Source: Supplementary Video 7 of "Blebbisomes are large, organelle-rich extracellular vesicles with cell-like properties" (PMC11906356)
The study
The authors examine very large membrane-enclosed vesicles released by cultured human and mouse cells, which they call blebbisomes. They ask how these vesicles form, what they contain and how they behave once separate from the cell.

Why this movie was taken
It belongs to a drug experiment in which single blebbisomes were followed over time in DMSO (the solvent control) or in small molecules that trigger apoptosis in cells. Left panel: a blebbisome in DMSO. Right panel: a different blebbisome in raptinal, a caspase-3 activator. Imaging is differential interference contrast (DIC), a transmitted-light method; there is no fluorescent marker, and the light and dark edges are optical shading. The field is given as 37 µm × 17 µm, which fits the two panels together, and the video covers 24 h. There is no printed clock, and the frame interval and drug dose are not given. The caption does not say which cell type released these blebbisomes.

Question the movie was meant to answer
How do the shape, surface and movement of a blebbisome compare over time in raptinal and in DMSO?

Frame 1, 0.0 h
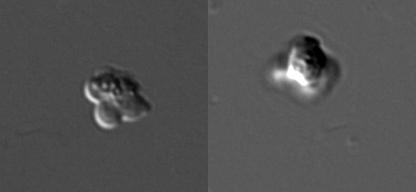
Each panel holds one blebbisome, a membrane-bound fragment about 6 µm across that has separated from its parent cell, carrying cytoplasm but presumably no nucleus. In blebbing cells, actomyosin contraction raises internal pressure, the membrane detaches from its cortex, cytosol inflates a smooth bulge, and a new actin-myosin cortex then forms and pulls it back. A blebbisome probably runs the same cycle on the cortex, ATP supply and organelles it took with it.

Raptinal tests whether such a fragment also carries working death machinery. In cells it releases mitochondrial cytochrome c and so activates caspase-3, which cleaves ROCK1 and drives strong contraction and blebbing before the cell breaks down. Blebbing alone is therefore not a sign of death here; a change in its pattern, or its loss, would be more telling.

At the start, the DMSO blebbisome has several smooth, rounded lobes, consistent with blebs, beside a granular body that probably holds organelles. The raptinal blebbisome is also lobed, with a dense, textured core and blurred lobes around it, probably because it is thick and partly out of focus. Both look intact, but one frame cannot show whether their lobes are moving, and the two already differ in shape, so each is best compared with its own start.

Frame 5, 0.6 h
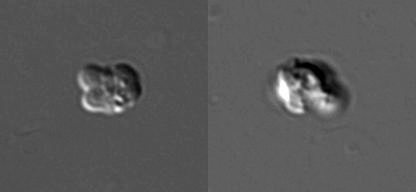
Both blebbisomes are mechanically active, remodelling their surfaces without a parent cell. The DMSO blebbisome has replaced its earlier cluster of lobes and tapered end with a compact, roughly four-lobed outline, and its granules now lie among the lobes and toward one side. The raptinal blebbisome has lost its broad side lobes and become an elongated body with a deep cleft between two lobes, its internal texture still visible.

Cortical contraction driving cytoplasm from one lobe into another would explain this, though rolling or a focus shift could contribute, especially in the raptinal blebbisome. On a blebbisome filmed every 5 s in the same study, a bleb covers one spot for only about 15-60 s. The views here are about half an hour apart, so many cycles fit between them and bleb rate cannot be judged.

In cells raptinal can lower mitochondrial membrane potential within 5 min and release cytochrome c by 30 min (PMC6642130), but when it was added here is not given, and the DMSO blebbisome changes shape too, so the cleft is not evidence of apoptotic contraction. Neither blebbisome shows obvious rupture, collapse or fragmentation.

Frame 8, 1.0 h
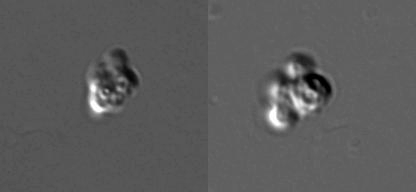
Both blebbisomes are still redistributing their cytoplasm, so neither has lost the ability to change shape. The raptinal blebbisome has gone from two elongated halves to a cluster of about four rounded lobes. The lobe holding most of the resolved granules is sharp, while its neighbours look smoother and blurred, probably lying at other heights. Rounded lobes with narrow clefts suggest that the cortex still constricts locally and the membrane still holds internal pressure.

The DMSO blebbisome has merged its four-lobed outline into a longer body with a bulge at one end. Small round profiles, probably vesicles or other organelles, now crowd the opposite half, leaving the bulge comparatively clear, as expected if fluid cytosol enters a bleb ahead of larger organelles.

Stronger contraction after ROCK1 cleavage could produce the raptinal lobes, but that blebbisome was lobed at the start, so this may be its ordinary cycling. Its lobes remain clustered, with no clear shedding of apoptotic-body-like pieces.

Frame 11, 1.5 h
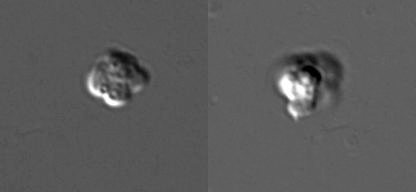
Both blebbisomes are still moving cytoplasm between lobes, but the contents are now arranged differently in each. The raptinal blebbisome has replaced its cluster of rounded lobes with a compact, high-contrast core, a small pointed projection at one end and broad, faint, blurred lobes curving around the opposite side. Contraction around the organelle-rich part, pushing fluid cytosol into large blebs, would produce this. The blurred lobes probably lie above or below the focal plane, so their size and clarity are uncertain. The point may mark a place where membrane is held by the substrate or pulled in by retracting cortex.

The DMSO blebbisome has shortened into a rounder body with shallow marginal lobes, and its granules now spread through most of it, including the formerly clearer half. Bleb retraction and internal mixing could explain this, as could rolling.

The raptinal core might reflect early apoptotic contraction, but that blebbisome began with a similar dense core and blurred lobes, so it may simply be revisiting an earlier state. Neither shows clear rupture or shed fragments.

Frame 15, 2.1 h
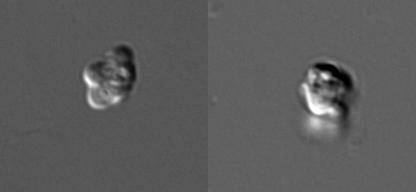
The raptinal blebbisome still reshapes its surface two hours in. The broad, blurred lobes around its core are gone from their old side, and a new out-of-focus lobe projects near where the point had been. Its granule-bearing core has become rounder and shifted by about 2 µm. Retraction of one set of blebs and inflation of another would do this, though the whole body rolling could carry the same lobes round, and the shift suggests some rolling or loose attachment. The point's disappearance argues against a lasting anchor to the substrate and fits a transient fold or tether.

The DMSO blebbisome has gone from a rounded body with shallow lobes to one with deeper clefts, two lobes on one side and a smaller one at the end. Its granules lie mostly in the body between them, consistent with renewed blebbing.

Both keep a bounded, textured interior, so any caspase-3 activity has not yet produced visible breakdown or arrest.

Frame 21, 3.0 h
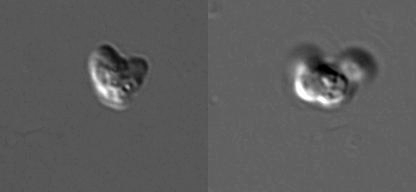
The raptinal blebbisome can still send large lobes out and take them back. The blurred lobe seen at 2.1 h had disappeared by 2.5 h, when most of the visible body lay in a sharp, elongated two-lobed form. By 3.0 h two rounded, blurred lobes, each perhaps 3-4 µm across, stand on the opposite side of a compact core that still holds the resolved granules. Pressure from a contracting cortex, inflating blebs at new weak spots, would explain this, though rolling could also bring lobes in and out of focus. The body shifted about 2 µm and then largely returned, which looks like local rocking rather than directed migration.

The DMSO blebbisome kept much the same lobed arrangement to 2.5 h, then became heart-shaped, with two smooth lobes beside a notch and granules mostly in the shared body.

The raptinal lobes currently extend further from the core, but similar ones came and went earlier, so they do not establish a drug effect. Neither blebbisome shows clear rupture or a detached fragment.

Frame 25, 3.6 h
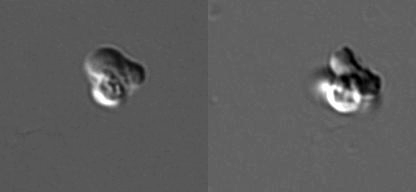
Both blebbisomes have again separated clear cytoplasm from their organelle-rich part. The DMSO blebbisome turned its heart shape into a broad, smooth lobe and a smaller side lobe, with its granules now packed into a compact, rounded end behind a constriction. Cortical squeezing around the granular part, pushing fluid cytosol into new blebs, would do this without any drug.

The raptinal blebbisome lost its two large, blurred lobes. It now has a sharper lobe about 2.5 µm across, a knobbly, high-contrast projection beside it and a rounded granular core displaced by about 2 µm, with faint lobes still out of focus at its flanks. Bleb retraction probably combined with rolling, which would bring different lobes into focus. The rougher outline could mean stronger contraction, but overlapping lobes could look the same. Neither has visibly ruptured or shed fragments.

The stillness between these two views is not a pause in blebbing: the movie repeats each view for three or four frames, so the surface is really sampled about every 0.5 h.

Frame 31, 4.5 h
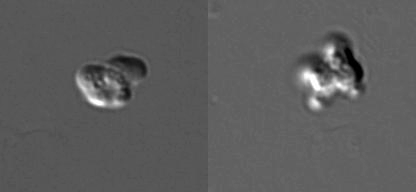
The raptinal blebbisome is still contracting and re-forming lobes, but its surface has become more irregular. By 4.1 h it had stretched to about 9 µm, with a rounded lobe about 2.5 µm across joined to its granular core by a narrow neck, and blurred lobes on the opposite side. By 4.5 h that lobe no longer stood apart and no free piece was visible, so it was probably pulled back, though rolling could also hide it. The body is now broad and angular, with small knobs of roughly 1 µm along one side and no single rounded core. Uneven cortical contraction, perhaps strengthened by caspase-cleaved ROCK1, could do this, but part of the body is out of focus and one such frame does not show a lasting change.

The DMSO blebbisome spread its packed granules through most of its body, then settled into a smooth oval holding them, with one clear lobe beside it. This is its familiar separation of fluid cytosol from organelles, with a smoother outline than its raptinal counterpart.

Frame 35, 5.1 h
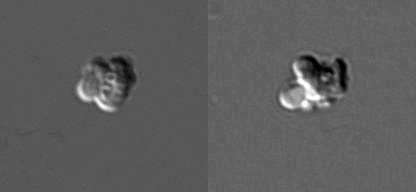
The raptinal blebbisome has recovered rounded, well-defined lobes, so its angular shape at 4.5 h was not a lasting collapse. A smooth lobe about 2.3 µm across, nearly free of granules, now sits against the body, and a second rounded lobe lies next to it. The resolved granules stay in the blockier remainder. Fluid cytosol pushed through a weak spot in the cortex would give such a clear bleb, and its roundness suggests that the membrane still holds pressure. More of the body is in focus, so rolling may have exposed lobes that already existed. Knobs of 1 µm or less still line one edge; they could be small blebs or folds of contracted cortex, and their presence in two successive views makes them worth following as a possible raptinal effect.

The DMSO blebbisome has exchanged its smooth oval for several shallow lobes, with vesicle-like granules lined up through its middle, so it too is still remodelling. The clear raptinal lobe touches its body, and neither blebbisome has visibly shed a piece.

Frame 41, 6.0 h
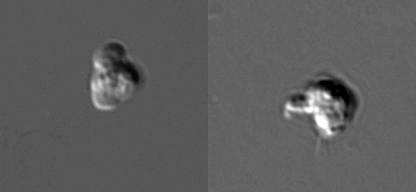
The raptinal blebbisome has pulled most of its contents into a compact body about 4.5 µm across and now extends a narrow arm roughly 2 µm long, with a small hooked tip. Its clear, rounded lobe had already merged into a broad, shallow-lobed outline by 5.6 h, probably by bleb retraction. The arm formed after that, and its angular shape suggests a fold or a partly retracted lobe rather than a freshly inflated bleb.

One or two faint, straight threads, about 1.5 µm long, also trail from the body. They resemble the retraction fibres or membrane tethers left when cells pull away from a substrate, and the body has shifted about 2 µm, although mostly toward the threads, so they may instead be thin protrusions. The row of small knobs is no longer distinct, which weakens it as a lasting raptinal effect.

The DMSO blebbisome drew its shallow lobes into a smoother, tapered body, then pushed out a smooth lobe about 2 µm wide from its granular part, still ordinary blebbing. The raptinal outline is rougher, but neither has visibly ruptured.

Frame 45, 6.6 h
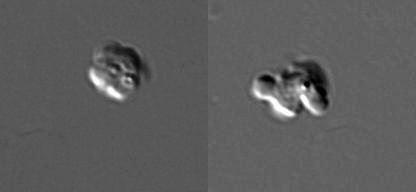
The raptinal blebbisome has exchanged its narrow, angular arm for a smooth, rounded lobe about 2 µm across on the same side, so it can probably still push fluid cytosol into such a projection. A deep cleft also divides the rest of its body, with an elongated lobe on one side and the finely granular part on the other, as uneven cortical contraction would produce. The rounding argues against a lasting contracted state, although rolling could have exposed other lobes.

The body has moved roughly 3 µm, mostly toward that lobe, and its trailing threads are gone, as expected of transient tethers or protrusions. They left nothing behind: the thin dark line now uncovered beside the body was there from the start, and an identical line lies in the DMSO panel, so it is an optical mark rather than membrane.

The DMSO blebbisome has drawn its lobe into a compact body about 5 µm across, with ring-like profiles up to 1 µm wide, probably vesicles or vacuoles. Neither has visibly ruptured.

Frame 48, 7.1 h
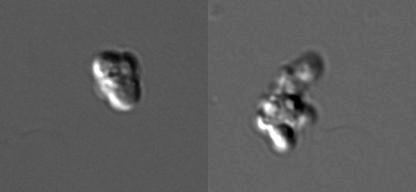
The raptinal blebbisome has stretched its cytoplasm into a chain of lobes about 9.5 µm long, slightly longer than its stretched form at 4.1 h. A blurred lobe about 2.5 µm across now stands at one end, joined to the granular middle by a lumpy bridge. A sharp, clear lobe bulges from the other end, and the smooth lobe and deep cleft of 6.6 h are no longer recognisable. Constriction of the middle, pushing cytosol both ways, could do this, though rolling may have unfolded lobes that were stacked in depth. Such beading resembles late apoptotic blebbing in cells, but the bridge looks continuous, so no piece has clearly been shed, and pinching off remains only a possibility.

The centre of the body moved only about 1 µm while both ends extended, which fits cytosol squeezed outward in two directions better than travel of the whole body.

The DMSO blebbisome has lengthened modestly to a compact oval about 5 µm long, with small profiles toward a notched end and a smoother lobe opposite. It remains much less fragmented in outline.

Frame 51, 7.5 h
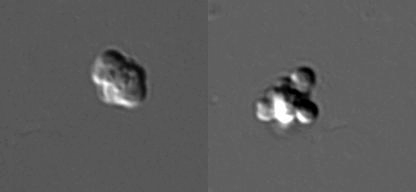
The raptinal blebbisome has gathered its stretched chain back into a compact cluster about 5.5 µm across, so the beading at 7.1 h did not end in visible fragmentation. Three smooth, rounded lobes, roughly 1.5-2 µm wide, now surround a high-contrast core, and no free piece lies nearby. Cortical contraction could have pulled the lumpy bridge in while cytosol refilled the lobes; their round outlines suggest that the membrane still holds pressure. Rolling or stacking in depth could also shorten the outline, and a faint blur beside the core suggests that some of the body is out of focus. The granules are harder to resolve, perhaps because the core is thicker or more tightly packed, which alone does not show apoptotic condensation.

The DMSO blebbisome has broadened into a body about 5 µm across with shallow marginal lobes and granules through its middle, so it is remodelling more gently than its raptinal counterpart over this interval. Neither has visibly ruptured.

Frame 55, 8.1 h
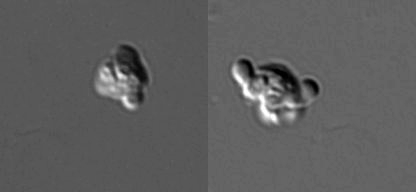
The raptinal blebbisome has spread its compact cluster into a broad granular body with a lobe on each side, about 8 µm from tip to tip. One lobe is elongated, roughly 1.8 by 2.5 µm, and the other is rounded and about 1.6 µm across. Both look nearly free of granules, consistent with cytosol pushed through weak spots in the cortex while organelles stay behind. Blurred lobes along another edge probably lie at a different height, so rolling or flattening may have contributed. Vesicle-like and elongated profiles are again resolved in the middle, so the dense core at 7.5 h was not lasting condensation and probably reflected stacking or focus.

The DMSO blebbisome has also become more divided: a smooth, elongated lobe lies beside its granular part across a deep groove, and a knob of about 1.5 µm protrudes at one end. Its gentler remodelling at 7.5 h was therefore temporary. Both lobes of the raptinal blebbisome still appear joined to its body, and neither blebbisome has visibly ruptured.

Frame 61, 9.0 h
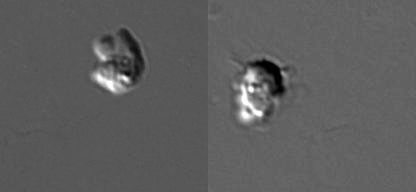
The raptinal blebbisome has taken in both clear lobes and drawn itself into a compact body of roughly 4 by 6 µm. Halfway through this interval it still extended a blurred lobe about 3 µm long, with a fainter one at its side. Both have since disappeared, so bleb extension and retraction probably continue, although rolling could also hide lobes. Fine projections of about 1-2 µm now stick out from two sides of the body, straight on one side and partly curved on the other. They resemble the threads seen at 6.0 h and could be membrane tethers left by retracting lobes, or thin actin protrusions; their recurrence makes debris less likely. Its outline is rough and its contrast high, but granules still show inside, so this could be stacking and defocus as easily as apoptotic contraction.

The DMSO blebbisome first became a smooth, many-lobed cluster, then opened a deep notch between a rounded lobe about 1.7 µm wide and a long, curved one, with granules in their shared base. It shows no comparable threads now, but one moment cannot tie them to raptinal. Neither has visibly ruptured.

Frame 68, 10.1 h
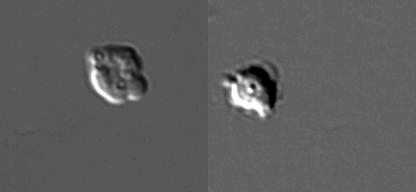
The raptinal blebbisome stays drawn in and has become more compact, with a body of about 4.5 µm and no large, clear lobe. Halfway through it had a smooth, rounded end, which has since become angular, with a knobbly stub of about 1 µm on one side, so its surface still moves. The fine threads of 9.0 h disappeared early, which fits transient tethers or protrusions. Its edges show strong contrast and few internal profiles are resolved beyond one round, vesicle-like body. Sustained cortical contraction or water loss, as in apoptotic cell shrinkage, could thicken and condense it this way, but so could rounding up or defocus, and earlier compact states reversed. A faint arc along one edge may be a thin lobe out of focus or an optical fringe.

The DMSO blebbisome has closed its deep notch and spread into a smooth, shallow-lobed body about 5 µm across, with ring-like vesicles or vacuoles scattered through it. The two now differ clearly in texture, but whether the raptinal blebbisome can bleb again will be the better test. Neither has visibly ruptured.

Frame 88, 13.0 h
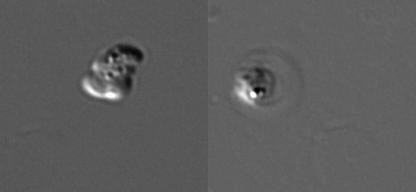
The raptinal blebbisome has stopped blebbing and probably lost its membrane barrier. By 10.5 h it had drawn in its stub and rounded into a smooth, dense sphere about 4.6 µm across, with fine straight threads beside it, one about 2.5 µm long, like retraction fibres left as an edge pulls in. By the next view, at 11.1 h, the threads and more than half of its contrast were gone, leaving a granular remnant with one highly refractile body, offset inside faint rings about 6.5 µm across. DIC contrast depends on refractive index, so this drop suggests that cytosolic protein leaked out or was diluted as the vesicle swelled. If the outer ring is a ballooned membrane, the sphere swelled nearly threefold in volume, though some rings could be optical fringes. Defocus alone is unlikely, because the granules in the remnant stay sharp.

From 12.0 to 13.0 h the remnant shifts by about 0.5 µm but keeps its shape, unlike the earlier, reversible compact states. Shrinkage, then abrupt swelling, resembles secondary necrosis in apoptotic cells, where caspase-3 can open gasdermin E pores (PMC5216131), though these are not always needed (PMC12697764); whether that happens here is unknown.

The DMSO blebbisome extended a clear 2 µm lobe, withdrew it and formed others, so it remains pressurised and contractile.

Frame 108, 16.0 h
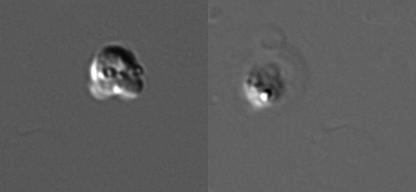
The raptinal blebbisome shows no return of contractile blebbing over these three hours, which strengthens the reading that it failed rather than paused. Its remnant, about 3.5-4 µm across, rearranged slightly between 13.5 and 14.1 h, its refractile body shifting by under 1 µm, then held nearly the same shape. Passive settling of uncontained organelles and protein would do this without ATP or a cortex. The outer arc stayed put while the remnant shifted, so it is more likely a ballooned membrane than an optical fringe. A faint ring about 2 µm across now lies beyond the remnant, near weak, changing traces seen since 13.5 h. It is probably a blister or loose piece of ghost membrane, or a drifting vesicle; its very low contrast argues against a bleb filled with concentrated cytosol.

The DMSO blebbisome split into two lobes across a groove, broadened, extended and lost clear lobes, and is now a notched body about 5 µm across with ring-like vesicles or vacuoles. It still holds pressure and contracts, so time in culture alone has not stopped it.

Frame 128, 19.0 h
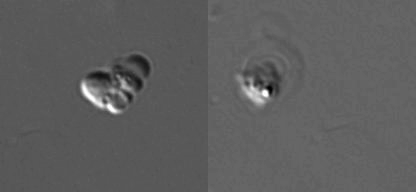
The DMSO blebbisome is still blebbing vigorously at 19 h, so it has kept a sealed membrane, a contractile cortex and presumably an ATP supply. It closed its notch, stretched to about 6.5 µm, put out a clear lobe roughly 2.5 µm wide, and lost it within half an hour as a tapered, granular end took its place. Three smooth lobes now surround a central cluster of granules, the same separation of cytosol from organelles seen in its first hours.

The raptinal remnant makes no such cycle. Its refractile body hardly moves and the outer arc persists, as expected of insoluble contents sitting inside a ruptured or leaky membrane. The faint outline beyond the arc weakens at 17.5 h but does not go away: by 18.0 h it is a ring with a granule inside, touching the arc, and it is now a wider, fainter loop. Slack ghost membrane that slowly spreads or drifts would look like this, whereas a bleb filled with concentrated cytosol should have far more contrast. A small point has appeared on the remnant's edge and nearby rings are clearer; settling or a slight focus change could explain both, and neither shows recovery.

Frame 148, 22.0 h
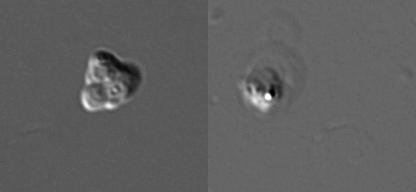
The DMSO blebbisome is still cycling at 22 h, and it shows that a rough outline can be part of normal blebbing. It lost its clear end lobe by 19.5 h, then contracted by 20.1 h into a compact body with a crinkled edge on one side. Membrane left slack by retracting blebs, and gathered by the contracting cortex, would wrinkle like this. By 21.0 h it had reinflated into about four smooth lobes, and it is now a rounded triangle about 5.5 µm across, with ring-like vesicles or vacuoles inside. Rough edges alone, as in the raptinal blebbisome before 10 h, are therefore weak evidence of a drug effect; its loss of cycling is the stronger sign.

The raptinal remnant stays about 3.7 µm across, its refractile body moving by only about 0.3 µm. The faint outline beyond the arc remains joined to it in each view, swinging from place to place and reaching roughly 3 µm across. It stays almost without contrast, so it is probably a slack blister of ghost membrane moving passively rather than a bleb pushed out by pressure. Nothing suggests recovery.

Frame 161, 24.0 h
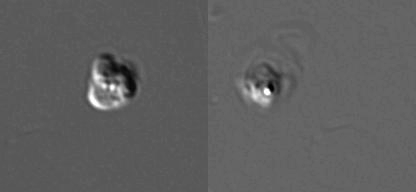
The DMSO blebbisome is still blebbing at the end of the recording, so it has probably kept a sealed membrane, working actomyosin and an energy supply for the full 24 h. By 22.6 h it had divided into lobes around deep clefts. At 23.1 h fluid cytosol filled a smooth, clear lobe about 3.5 µm wide, leaving the granules behind. It then drew into a compact oval by 23.7 h and has now re-formed a small lobe beside its rounded, granular part.

The raptinal remnant keeps its size, and its refractile body shifts by only about 0.5 µm. The faint outline beyond the arc was a nearly round blister, 3.5-4 µm wide, at 23.7 h and has become a folded loop that still meets the arc, as slack ghost membrane without internal pressure would fold.

Irreversible loss of cycling and contrast after about 10.5 h, rather than lobing or roughness, is thus the clear difference. It fits raptinal-triggered death, but one blebbisome per condition and no caspase reporter leave the cause unproven.

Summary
A blebbisome blebs without a parent cell, probably by the usual cycle: actomyosin contraction raises pressure, fluid cytosol inflates a clear lobe, and a rebuilt cortex retracts it while most organelles stay in the granular body. DIC shows the resulting shapes but not the cortex, ATP or caspases.

The DMSO blebbisome kept remodelling for 24 h, from a lobed cluster at the start through heart-shaped (3.0 h), compact (6.6 h) and broad (10.1 h) forms to a small new lobe at the end. The raptinal blebbisome also exchanged lobes for about 9 h, including large ones at 3.0 h and a chain about 9.5 µm long at 7.1 h, and repeatedly recovered from compact states. It then drew in, becoming angular and dense by 10.1 h and a smooth sphere about 4.6 µm across by 10.5 h. By the next view, at 11.1 h, more than half of its contrast had gone, leaving a granular remnant inside faint rings, probably leaked contents and ghost membrane. The remnant later only shifted slightly. From about 14 h a second, very faint outline beyond it changed shape and position, probably slack ghost membrane rather than renewed blebbing.

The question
At first the two blebbisomes behave alike: both form and lose lobes, and roughness alone does not separate them, since the DMSO blebbisome also crinkled at 20.1 h. The lasting difference is that the raptinal blebbisome compacts (9.0-10.5 h), loses contrast by 11.1 h and then keeps a nearly fixed remnant, while the DMSO blebbisome keeps changing shape to 24 h. The raptinal body also travelled further before failing, then nearly stayed put.

The movie answers the descriptive question clearly for this pair, best at 3.0, 10.1, 11.1 and 24.0 h. It answers only partly whether raptinal is responsible: there is one blebbisome per condition and no caspase or membrane-integrity reporter. Views are about 0.5 h apart, while blebs on a blebbisome in another movie of the study last about 15-60 s at one spot, so bleb rate cannot be measured.

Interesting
1. The raptinal blebbisome shrank, then lost most of its contrast between two views half an hour apart, after some 10 h of activity. This could be caspase-driven secondary necrosis, perhaps through gasdermin E (PMC5216131), though other routes exist (PMC12697764). Raptinal also damages mitochondria and can kill cells without caspases (PMC6642130), so energy failure is an alternative. I am fairly confident of barrier failure, but not of the mechanism. Dextran entry, loss of a cytosolic fluorescent protein, ATP and caspase-3 reporters, a caspase inhibitor and gasdermin E-null blebbisomes would test it.

2. The raptinal body moved about 7 µm between 3.0 and 10.1 h, whereas its remnant later stayed within about 2 µm for 13 h, so stage drift is an unlikely cause; the DMSO blebbisome stayed within about 3 µm of its start. Blebbing may power rolling when adhesion is weak. The displacement is clear, but its cause and any link to raptinal are uncertain. Tracking many blebbisomes on different coatings, with and without blebbistatin, would help.

3. Large DMSO lobes often filled with clear cytosol while granules stayed behind, still at 23.1 h. The old cortex or an internal network may act as a sieve. The pattern is convincing, the mechanism a guess. Labelled actin, mitochondria and tracers of graded size, with actin or ATP inhibitors, would test it.

